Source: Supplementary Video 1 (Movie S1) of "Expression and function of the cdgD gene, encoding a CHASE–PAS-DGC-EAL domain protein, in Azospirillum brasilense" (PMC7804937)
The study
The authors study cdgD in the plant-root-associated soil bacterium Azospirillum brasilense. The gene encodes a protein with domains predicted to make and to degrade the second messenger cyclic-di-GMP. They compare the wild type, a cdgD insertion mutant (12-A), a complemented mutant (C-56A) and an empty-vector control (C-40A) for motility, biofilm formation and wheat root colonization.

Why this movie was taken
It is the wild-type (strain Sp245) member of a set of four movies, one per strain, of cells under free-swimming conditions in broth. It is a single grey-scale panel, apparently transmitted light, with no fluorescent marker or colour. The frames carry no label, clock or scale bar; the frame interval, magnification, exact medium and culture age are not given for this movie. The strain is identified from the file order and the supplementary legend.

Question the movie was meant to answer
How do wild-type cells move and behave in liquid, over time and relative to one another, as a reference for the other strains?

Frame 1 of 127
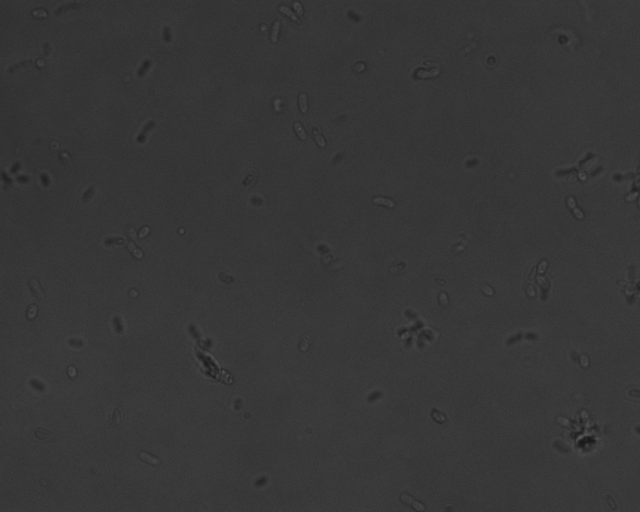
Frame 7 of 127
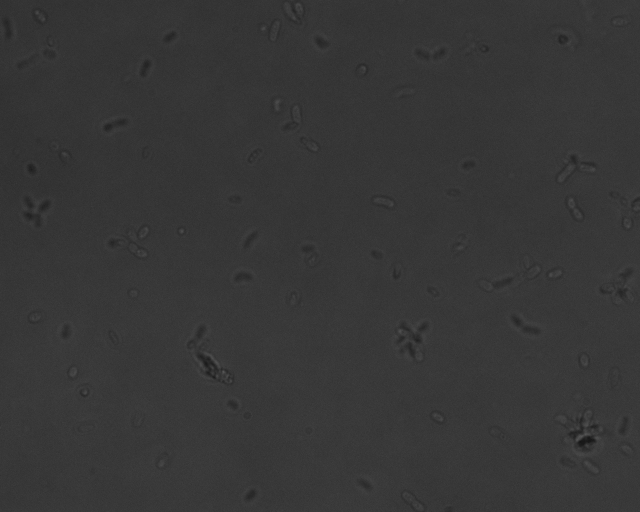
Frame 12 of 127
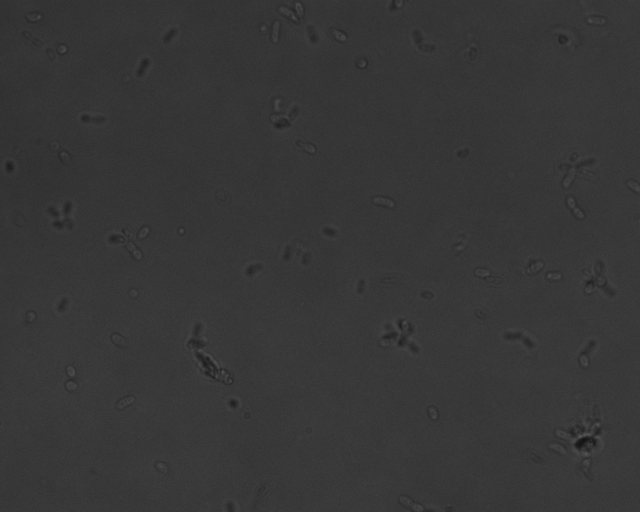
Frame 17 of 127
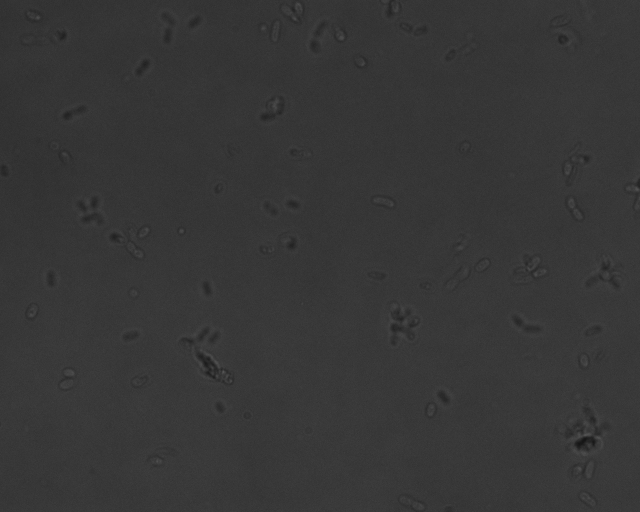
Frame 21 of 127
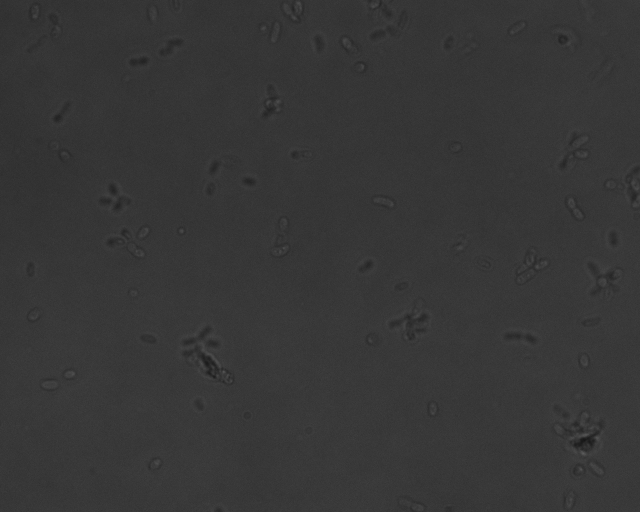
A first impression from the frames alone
A multicellular cluster travels as a unit on an almost repeated anticlockwise loop. Seen: several cells keep together, move about 0.4 cell length per frame, complete a loop, retrace part of it closely, then overshoot upward and leave. Fixed cells do not move, most drifting cells slip slowly left, and the cluster sometimes moves against them. Inference: unequal thrust from several active flagella gives a net force and torque, so joined cells swim together. The later departure from the first track argues against a fixed swirl. Swimming near glass also bends paths into circles and could contribute.

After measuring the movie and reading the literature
A small star of bacteria swims in circles
In one movie, one group of about five joined bacteria moved as a single rigid body round about one and a half anticlockwise turns, in a way that fits swimming better than being carried by a swirl in the liquid.

One small star of about five bacteria, the only cluster measured, travels round a loop as one unit. That much is seen. The cells sit with poles inward and keep their arrangement for some 90 frames. The star runs round an anticlockwise oval, retraces part of it closely, then fails to turn at the same height and leaves at the top.

The tests that would settle the cause cannot be run here: there are no beads, no paralysed clusters and no visible flagella. What remains is the motion itself. I registered the star's image between frames, giving body angle independently of its path. Body and heading turn at 6.81 and 6.80 degrees per frame. Two steady trends always correlate, so I removed them; the small hurries and delays still match (r=0.86, best at zero lag). A velocity fixed in the body explains 91% of the variance, 96% with drift, against 77% for a swirl and 88% for any linear flow. Fitted to the first loop, the body model predicts the later path with 1.5 px error per frame, against 5.9 and 4.9, although the later path partly leaves the fitted area, which handicaps the flow models. Thirteen other tracks inside the loop show no swirl (slope -0.03, interval -0.13 to 0.12), while the same test gives 0.91 on the star. Several of those tracks are fixed cells and their depth is unknown.

Some results fit badly. The fitted drift is larger than that of neighbours, changes between halves, and predicts a leftward shift of the loop that did not happen, so thrust was probably not constant or the star tilted. A passing cell overlaps it at frames 80-86, so its departure may include a nudge. I still consider self-propulsion of this cluster about 85% likely.

How it is driven is untested. One active motor or several unequal ones would look alike. The torque may be built in or come from nearby glass; 41% of 59 other moving tracks turn anticlockwise, which does not decide it.

No comparable group was seen in 0 of 3 other movies, by eye on sampled frames. That says nothing about the strains.

The paper says wild-type cells lost motility and began to form small flocs; it does not mention a swimming floc in the passages read, and Figure 3 shows only agar rings. Caulobacter rosettes are already known to swim, rotate rigidly and need only one motor. This is a single Azospirillum example of that kind, and older clumping papers that I could not open may contain it. Its use is a caution: joining a small floc need not mean that motion has stopped.

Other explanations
1. Local swirl or flow, about 6%. For: solid-body flow also turns the body with the heading; a linear field explains 88%. Against: neighbours inside the loop show no swirl (13 tracks, with the limits above), held-out error is larger, and at nearly the same place (frames 32 and 81) body angle and later path differ.
2. Tether to the fixed cell inside the loop, about 2%. Against: distance varies about 35-80 px (read from the track) and the cluster leaves.
3. One motile member or attached cell tows passive members: not separable from several active members; a form of self-propulsion.
4. Nudge by a passing cell at frames 80-86 as the cause of the departure: possible; that cell overlaps and the match falls to 0.73. This weakens 'departure shows it is not a swirl' as a stand-alone argument.
5. Wall-induced circling as source of the torque: open. Among 59 other moving tracks 41% turn anticlockwise, so no common sense is seen, but drifting cells and other heights are mixed in.
6. Tracking artefact: rejected by direct views.

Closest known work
Nearest, opened: PMC7568532, Caulobacter crescentus rosettes. Same: rosettes self-propel, rotate as rigid bodies, follow curved paths and are explained by as few as one flagellar motor; their simulations near a wall converge to closed orbits. Different: species; mainly sessile members; 3.6 um/s and about 1 rad/s; observed tracks diffusive. Here rotation is in-plane at 6.8 deg/frame, about 1.8 rad/s at 15 frames/s. Left as new: only one example in A. brasilense, with body angle and heading locked through 1.5 turns.
PMC7616083 (abstract only): choanoflagellate colonies, summed flagellar thrust gives helical swimming; different organism.
PMC4438609 (abstract only): single E. coli circle near surfaces.
PMC6406031 (opened by keyword): A. brasilense cells clump and lose motility near the air interface; it does not describe swimming clumps in the passages read.
PMC4644645 (tried, not open): A. brasilense clumping; it or related older papers may already report motile clumps, so absence from print is not established.

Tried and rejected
Swirl, linear flow and tether models. Raw body-heading correlation of 0.998, discarded because two steady trends always correlate. Neighbour direction relative to the cluster (mean cosine 0.02; 34% aligned, 31% opposed): no co-movement. Common turning sense as a wall test: inconclusive. Blob-size census across movies: not used, dominated by overlap and crowding. Linking in S2 and S3: unreliable. Drift term of the body model: not interpreted as real drift.

